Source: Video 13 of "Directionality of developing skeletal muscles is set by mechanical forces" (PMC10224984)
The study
The authors film living zebrafish embryos, anaesthetised and embedded in agarose, to ask how young facial muscle cells acquire their shape and direction, and whether the nearby forming cartilage has any part in this.

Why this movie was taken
It belongs to the description of normal cell behaviour in the adductor mandibulae, a jaw muscle, in an unperturbed control embryo. Single panel, greyscale fluorescence from labelled differentiating muscle cells. The reporter is not stated for this movie; related movies label muscle cells with DsRed switched on by tbx1-driven Cre, so this is probably the same. Pale spheres and coloured lines are software overlays: the spheres appear to mark tracked nuclei and the lines their paths, coloured by time (violet early, red late, key at lower right). Live imaging was by light-sheet microscopy. The printed clock runs from about 0:03 to 4:57 (h:min), which suggests about 3 min per frame. The embryo's age at the start is not stated. Scale bar 15 µm.

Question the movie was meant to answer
What do the nuclei of differentiating muscle cells do over several hours?

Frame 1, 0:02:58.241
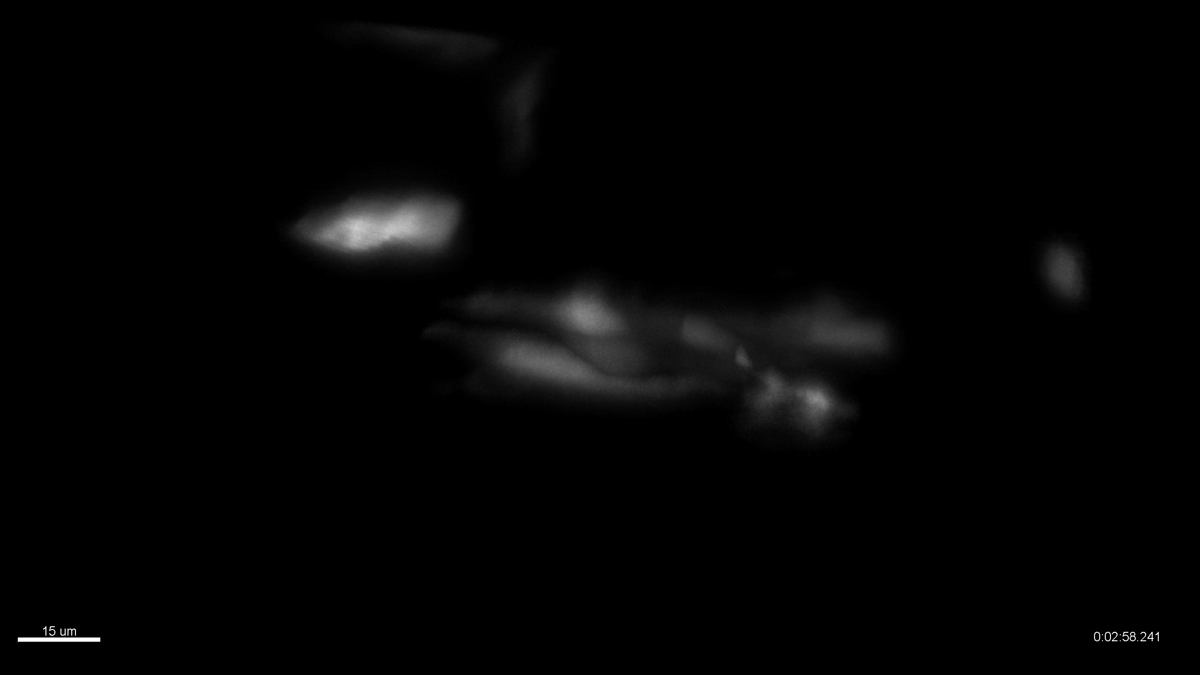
The adductor mandibulae, which closes the jaw, is being assembled here from first-arch mesoderm. Its precursors become myocytes, which elongate, align and fuse into multinucleated fibres, and these eventually anchor on cartilage built by neural crest cells. In other muscle systems, microtubule motors and the cytoskeleton move nuclei within the young fibre, first toward the middle and later apart. Tracking nuclei here asks whether they hold their place or travel along the cell as it takes on its shape and direction.

At the start, several differentiating cells are already polarised: a bundle roughly 85 µm long contains spindle-shaped cells lying nearly parallel, with thin processes tapering from one end. Their swollen, brighter middles probably house nuclei, but a reporter filling the cell is also brighter wherever the cell is thick, so fusion and nuclear number cannot be judged yet. A separate bright cell, about 30 µm long, is stouter, pointed at one end and blunt at the other, so it may be less elongated or seen at a different angle. At the bundle's far end, a ragged, lobed cell could be extending protrusions or be unhealthy. The dark surroundings may hold unlabelled muscle and cartilage cells. No nuclear tracks are displayed yet.

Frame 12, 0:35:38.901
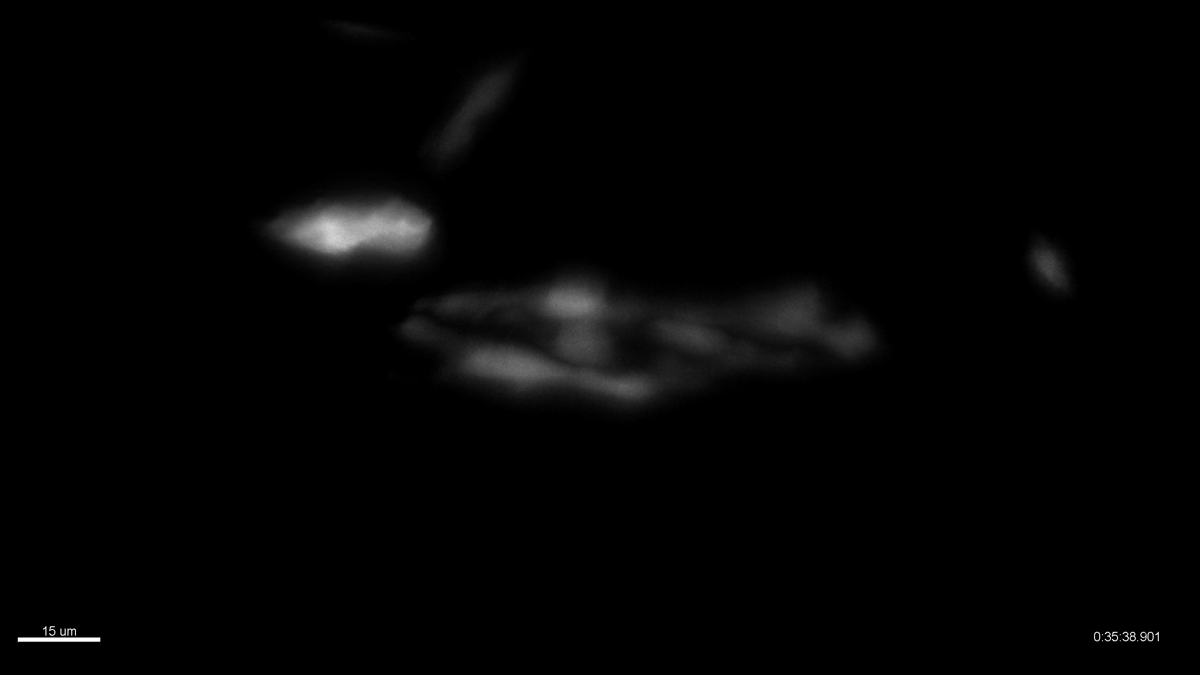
The young muscle cells largely keep their polarity and alignment over this half hour, while internal swellings rearrange on a scale of only a few micrometres. Everything shifts the same way, but not equally: the separate bright cell and the bundle's near end move about 5 µm, the distant cell and the bundle's far end about 3 µm. Most of this is tissue movement rather than nuclear travel, with perhaps slight stretching along the muscle axis. Against it, the faint central swelling rounds up and comes to lie beside the brighter upper one, a relative shift of 3 to 4 µm. The lower cell gains a second bulge along its once-smooth process after about 0:24. This could be a displaced nucleus, pooled cytoplasm or a neighbour entering the plane; fusion is not shown.

The ragged cell noted earlier now looks unlike a settled myocyte: it stretched, compacted and vanished by about 0:21. Such speed suggests a migratory cell, perhaps a macrophage, though its identity is untested. A thin cell outside the bundle tilts and appears longer, by reorientation or changing depth.

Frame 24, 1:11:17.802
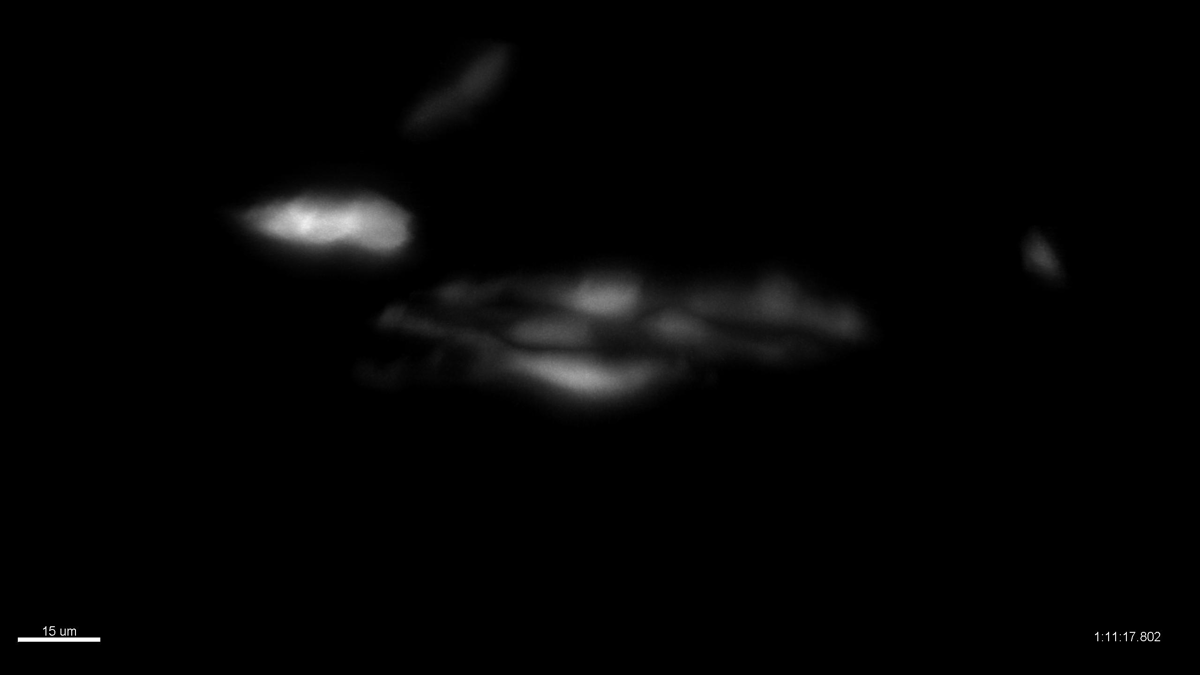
Bulky cell bodies, probably with their nuclei, now travel along the muscle axis while the bundle keeps its overall outline. The lower cell shows it best: its main swelling moves about 11 µm toward mid-bundle, most of it within the first 12 to 18 minutes, then slows beside the second bulge. That bulge does not disappear into it but stays almost in place as the tip of a far-end arm, and a thin process remains where the swelling had been. A cell whose two ends persist while its bulk moves fits microtubule motors carrying a nucleus through it better than a whole cell sliding, although its membrane is not resolved. Whether the bulge holds a second nucleus is unknown, so fusion remains unproven.

The upper swelling shifts about 7 to 8 µm toward the far end, mainly between about 0:47 and 0:59, then gives back 3 to 4 µm. The central one lengthens and lags the other way, so the two end 8 to 9 µm apart. Because neighbours move differently, a shared tissue drift of 1 to 4 µm cannot explain this. Faint processes now spread from the near end, and the thin outside cell briefly bends, then straightens at a shallower tilt.

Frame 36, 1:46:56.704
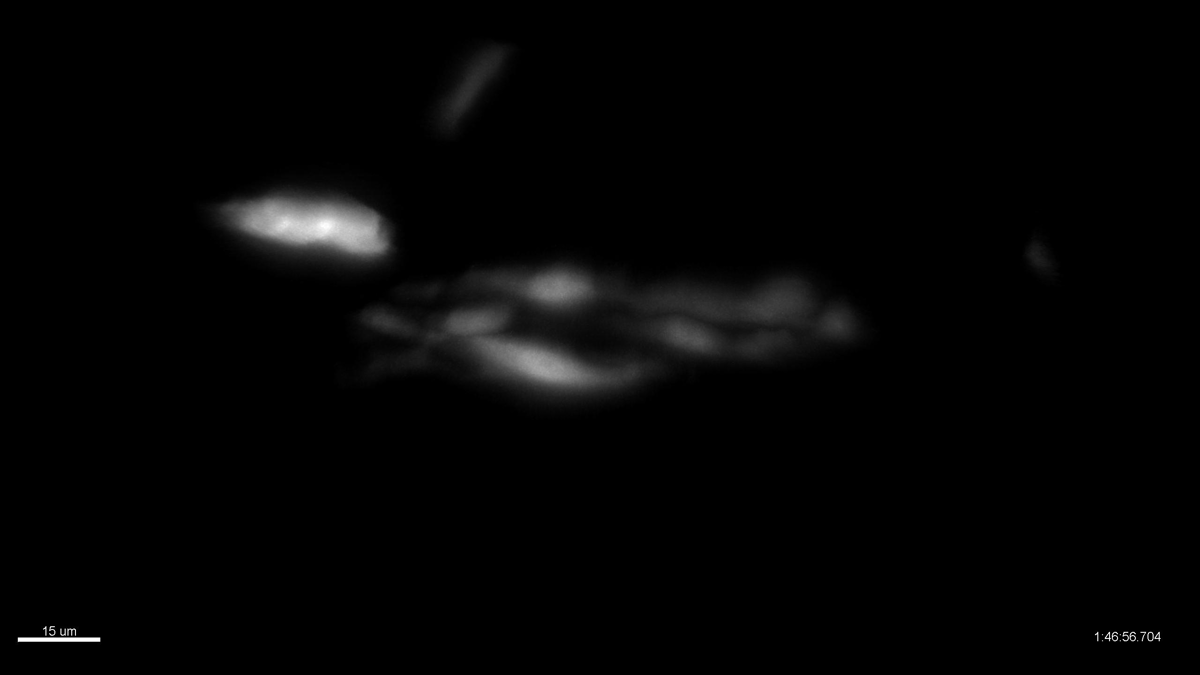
Swellings that probably house nuclei now move in both directions along the muscle axis, so the traffic isn't a one-way march toward the middle. The central swelling shortens beneath the upper one until about 1:35, then lengthens and slides roughly 13 µm toward the near end by 1:47, about 1 µm per minute. Over those same minutes, the fainter swelling beyond it stretches and shifts a few micrometres toward the far end, opening the gap between them from about 22 to 39 µm.

The separate bright cell drifts only about 4 µm with little change of shape, so tissue movement can't explain this divergence. Motors spreading nuclei within one fibre could, but so could two cells sliding apart, since no shared membrane is resolved. The upper swelling gives up all of its earlier far-end gain, moving about 8 µm back, mostly before 1:30. The lower cell's single mass first compacts, by about 1:26, then stretches obliquely and starts back toward the near end, about 6 µm by 1:47, undoing half of its earlier run. Nuclei that reverse like this are not yet being anchored. Around them the bundle keeps its alignment and nearly its length, while the outside cell swings to a steeper angle.

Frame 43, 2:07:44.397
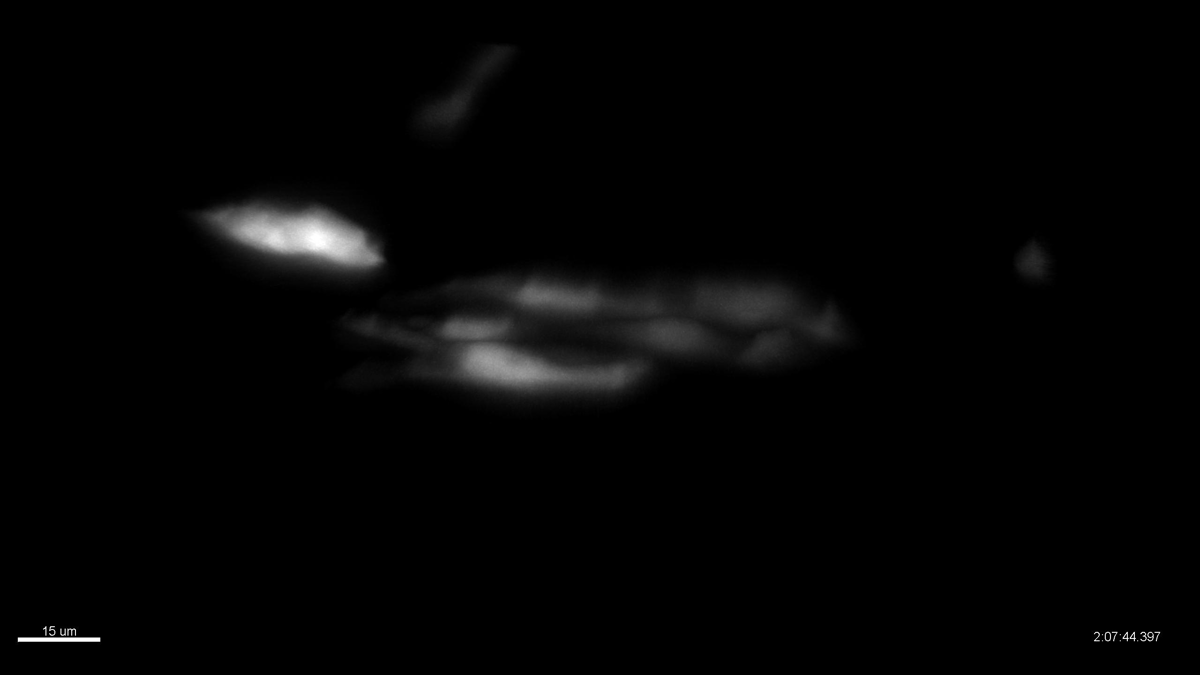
The lower cell keeps shifting its bulk toward the bundle's near end: its main swelling moves a further 7 µm at a fairly steady pace, about 0.3 µm per minute, and a thin arm remains toward the far end. The arm's tip retreats only 1 to 2 µm, similar to the local drift, so a nucleus or cytoplasm moving inside a persisting cell explains this better than the whole cell sliding. The mass stays single, so fusion remains unproven.

The central swelling's run has stopped. It rounds up until about 1:56, then flattens again with little net travel, while the swelling beyond it moves back about 3 µm. The gap closes slightly, from 39 to 35 µm, so steady spreading isn't supported. The upper swelling stretches into a bar after about 2:02.

The separate bright cell's blunt end narrows to a point, making it more spindle-like, through bipolar elongation or slight rotation. Near-end processes that crossed now run more nearly parallel, and the outside cell's lower end spreads into a foot, probably a protrusion.

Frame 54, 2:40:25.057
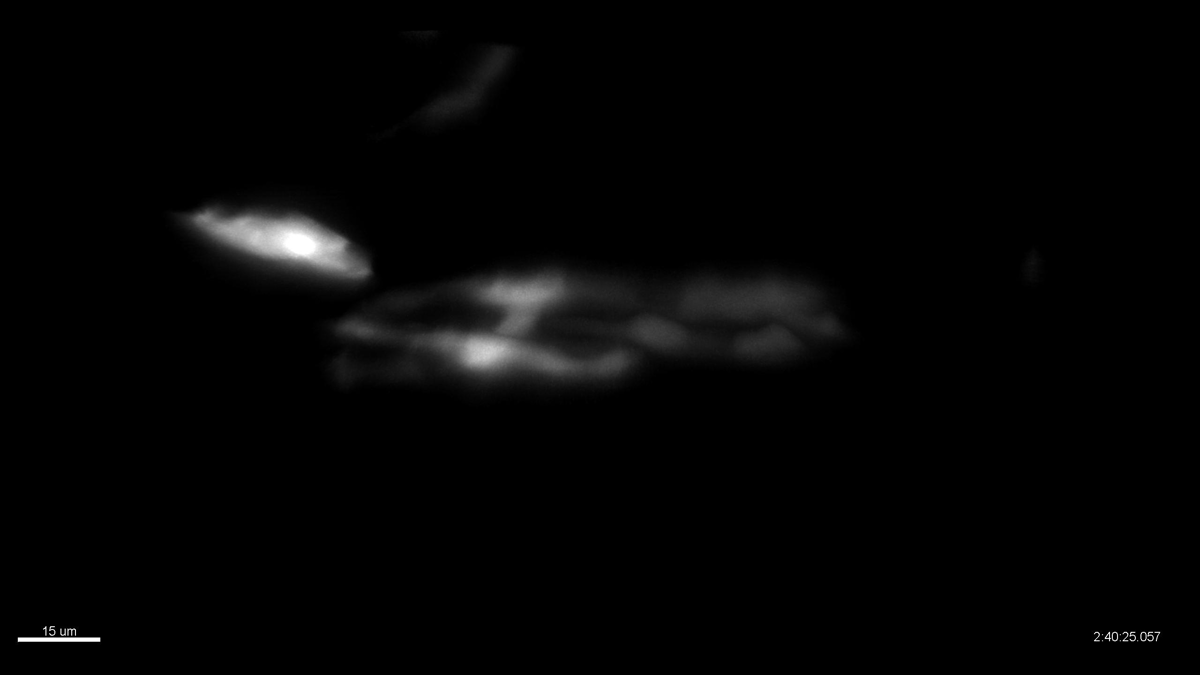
Two bundle cells now draw their swellings together and make lateral contact, or at least overlap in depth. The upper swelling moves about 6 µm toward the near end while the central one shifts a similar distance the opposite way. They meet by about 2:20, form one block by 2:26, then narrow into an oblique bridge that reaches the lower cell by 2:40. That is what myocytes preparing to fuse might look like, but a cell or nucleus squeezing obliquely between neighbours would look similar. No membrane opening or mixing of contents is resolved, so fusion remains unproven.

The central swelling's return also reverses its earlier separation from the swelling beyond, closing that gap to about 26 µm. Meanwhile the lower cell's bulk rounds up by 2:26, and it now appears continuous with the main near-end process, perhaps as cytoplasm gathers around a nucleus.

The separate bright cell slims while keeping its length, becoming more spindle-like. The outside cell's foot narrows after about 2:30 into a fine process, consistent with protrusion growth.

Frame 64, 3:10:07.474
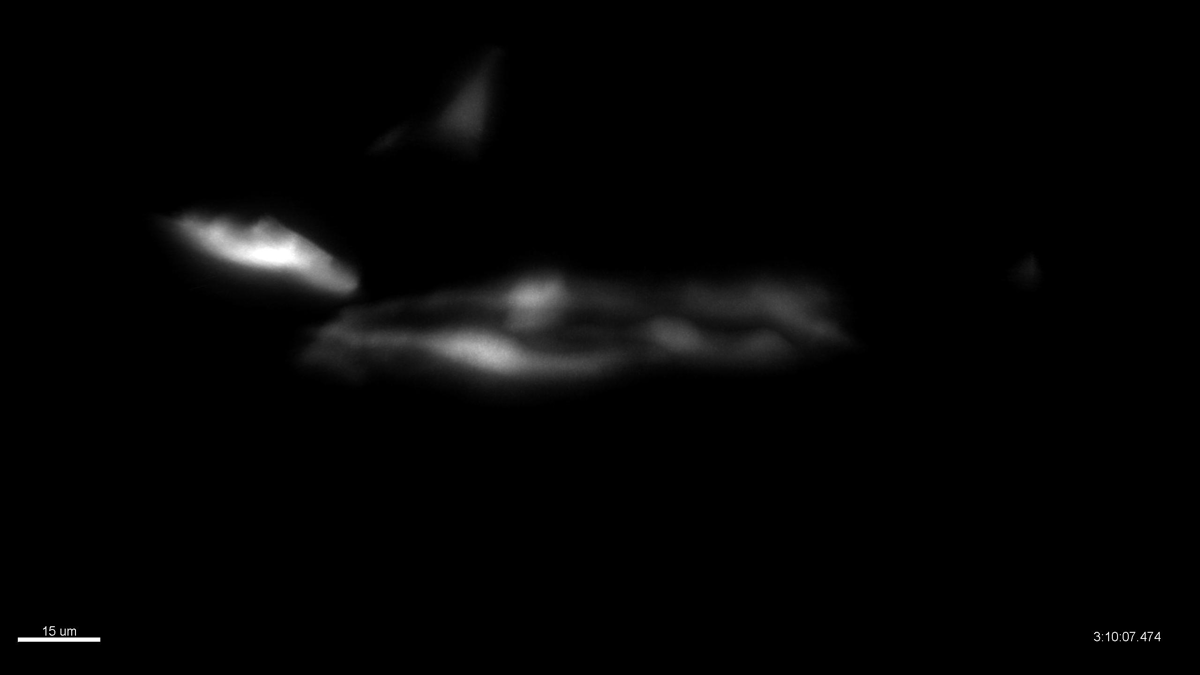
The apparent bridge between neighbouring muscle cells does not last. Its foot pulls away from the lower cell between about 2:46 and 2:55, and the material gathers into a compact upper swelling. Contact with the lower cell was therefore transient, or a nucleus or cell body passed obliquely at another depth. This does not settle fusion, because nuclei stay distinct in a fused muscle cell; only membrane opening or cytoplasmic mixing would show it.

The lower cell's rounded mass stays in place but stretches into a smooth spindle after about 2:55, with arms running both ways, as if a nucleus and its cytoplasm were flattening along the muscle axis. The swelling beyond moves about 4 µm toward the far end.

The bundle itself lengthens from roughly 95 to 102 µm. Its near-end processes converge into a frayed tip that advances about 5 µm, more than the separate bright cell's drift of 3 µm, so protrusive growth is likely, perhaps toward a future attachment site. The surroundings may be stretching too: the separate cell and the distant cell, which lie beyond opposite ends of the bundle, have moved about 15 µm farther apart since 0:03.

In the separate bright cell, the round core spreads lengthwise. The outside cell bends, then its body fills into a triangle by 3:10 while keeping a thin process, through either cytoplasmic flow or a change in depth.

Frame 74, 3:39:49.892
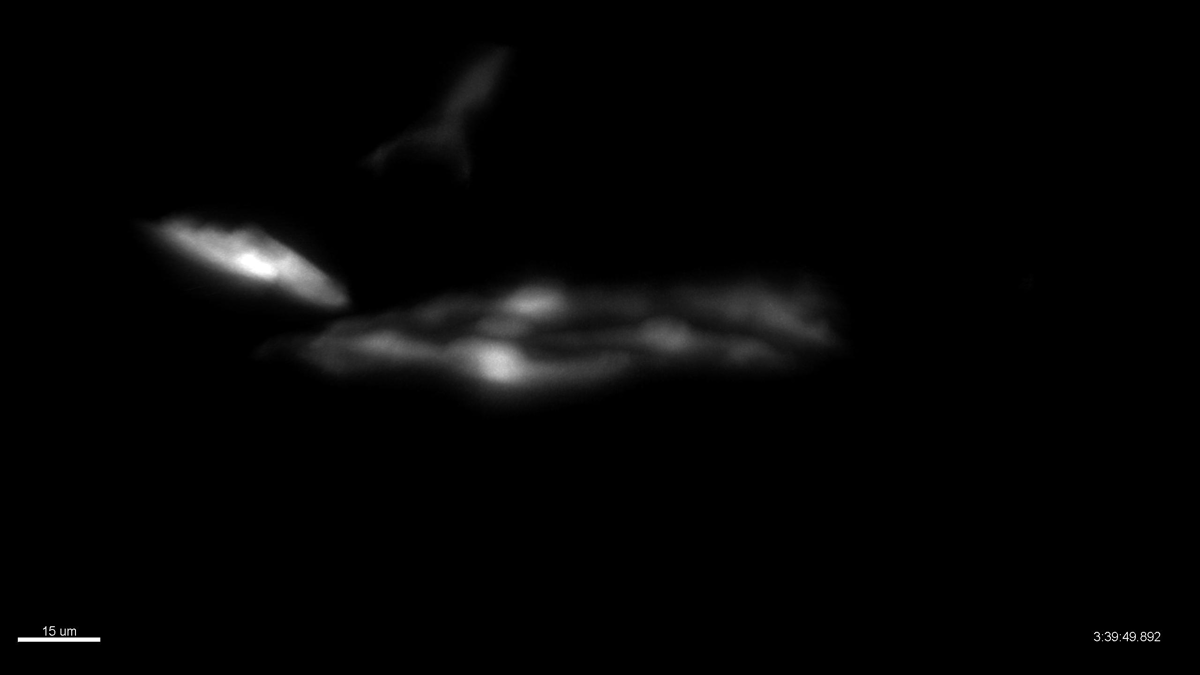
The compact upper swelling now separates into two bodies, so the earlier "gathering" was probably two overlapping bodies rather than a merger. One remains as a flattened bar, while a fainter one becomes distinct between it and the lower cell by about 3:31 to 3:34. If these are nuclei, they approached and parted again. They could have done so in two separate cells or inside a shared fibre, so the question of fusion stays open.

The lower cell reverses its flattening: its spindle-shaped mass rounds up, mostly by 3:25 and fully by about 3:37, and shifts 2 to 3 µm toward the far end, against a local drift of roughly 2 to 3 µm the other way. A second, elongated swelling appears about 20 µm away in the near-end process between 3:19 and 3:25. Two nuclei moving apart could do this, but so could pooled cytoplasm or an overlapping neighbour. The swellings farther along follow the drift.

A fine process extends about 7 µm from the bundle's near end, continuing its protrusive growth. The separate bright cell slims slightly. The outside cell's triangular body thins into a forked shape, mainly after 3:31, suggesting two protrusions exploring before one direction is settled.

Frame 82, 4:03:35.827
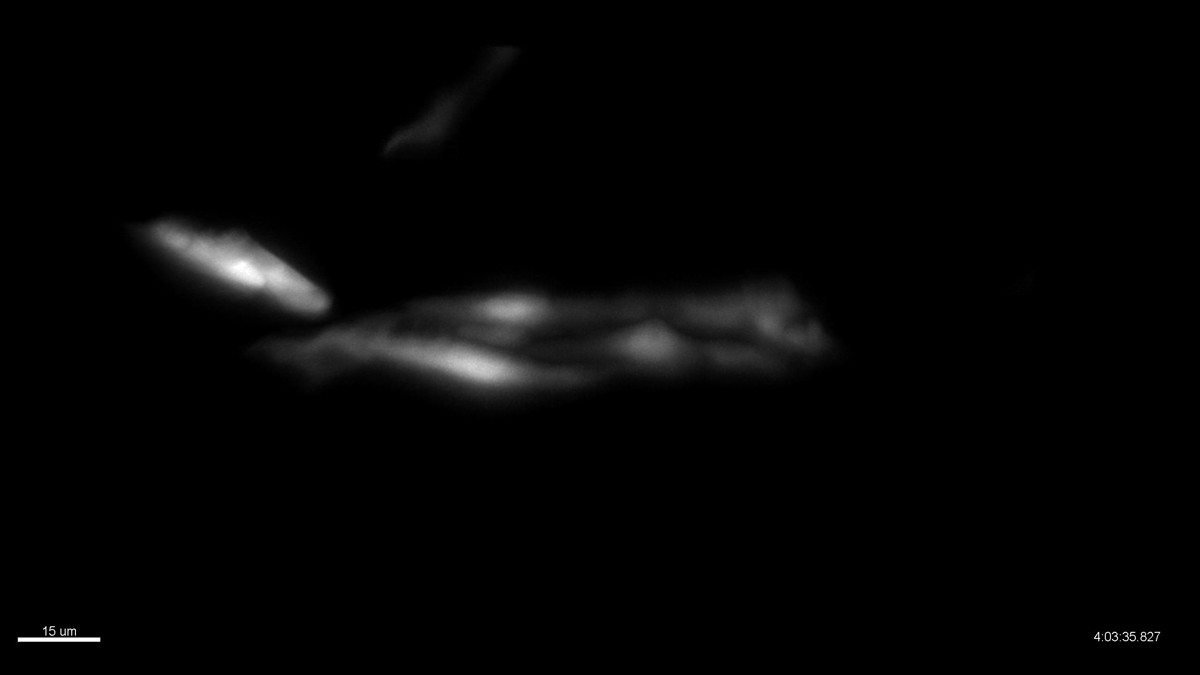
The lower muscle cell flattens again, so its central mass is cycling between round and spindle rather than elongating steadily. The mass starts to stretch by about 3:48 and becomes a long, smooth taper by 4:03. Its centre moves about 4 to 5 µm toward the near end, more than the 2 µm drift of the separate bright cell, so it combines a change of shape with modest travel. A nucleus and its surrounding cytoplasm being squeezed or pulled along the axis would fit. The second swelling in the near-end process blends into the taper, which weakens the earlier suggestion of two separating nuclei and favours shifting cytoplasm or overlap.

The swelling beyond does the reverse, thickening into a compact diamond while following the drift; the faint body beside the upper swelling dims, perhaps by changing depth. Neighbours therefore aren't synchronised.

The bundle's far end, tapered until now, reshapes too. A short spur rises from its upper side at about 3:43, then blends into a broader end by 4:03, with a small lobe standing beyond it. These are probably protrusions, perhaps probing for an attachment site.

The outside cell loses one fork between about 3:48 and 3:54 and straightens along the other, supporting exploratory protrusion followed by retraction, though it also dims and may be leaving focus. The bundle keeps its length.

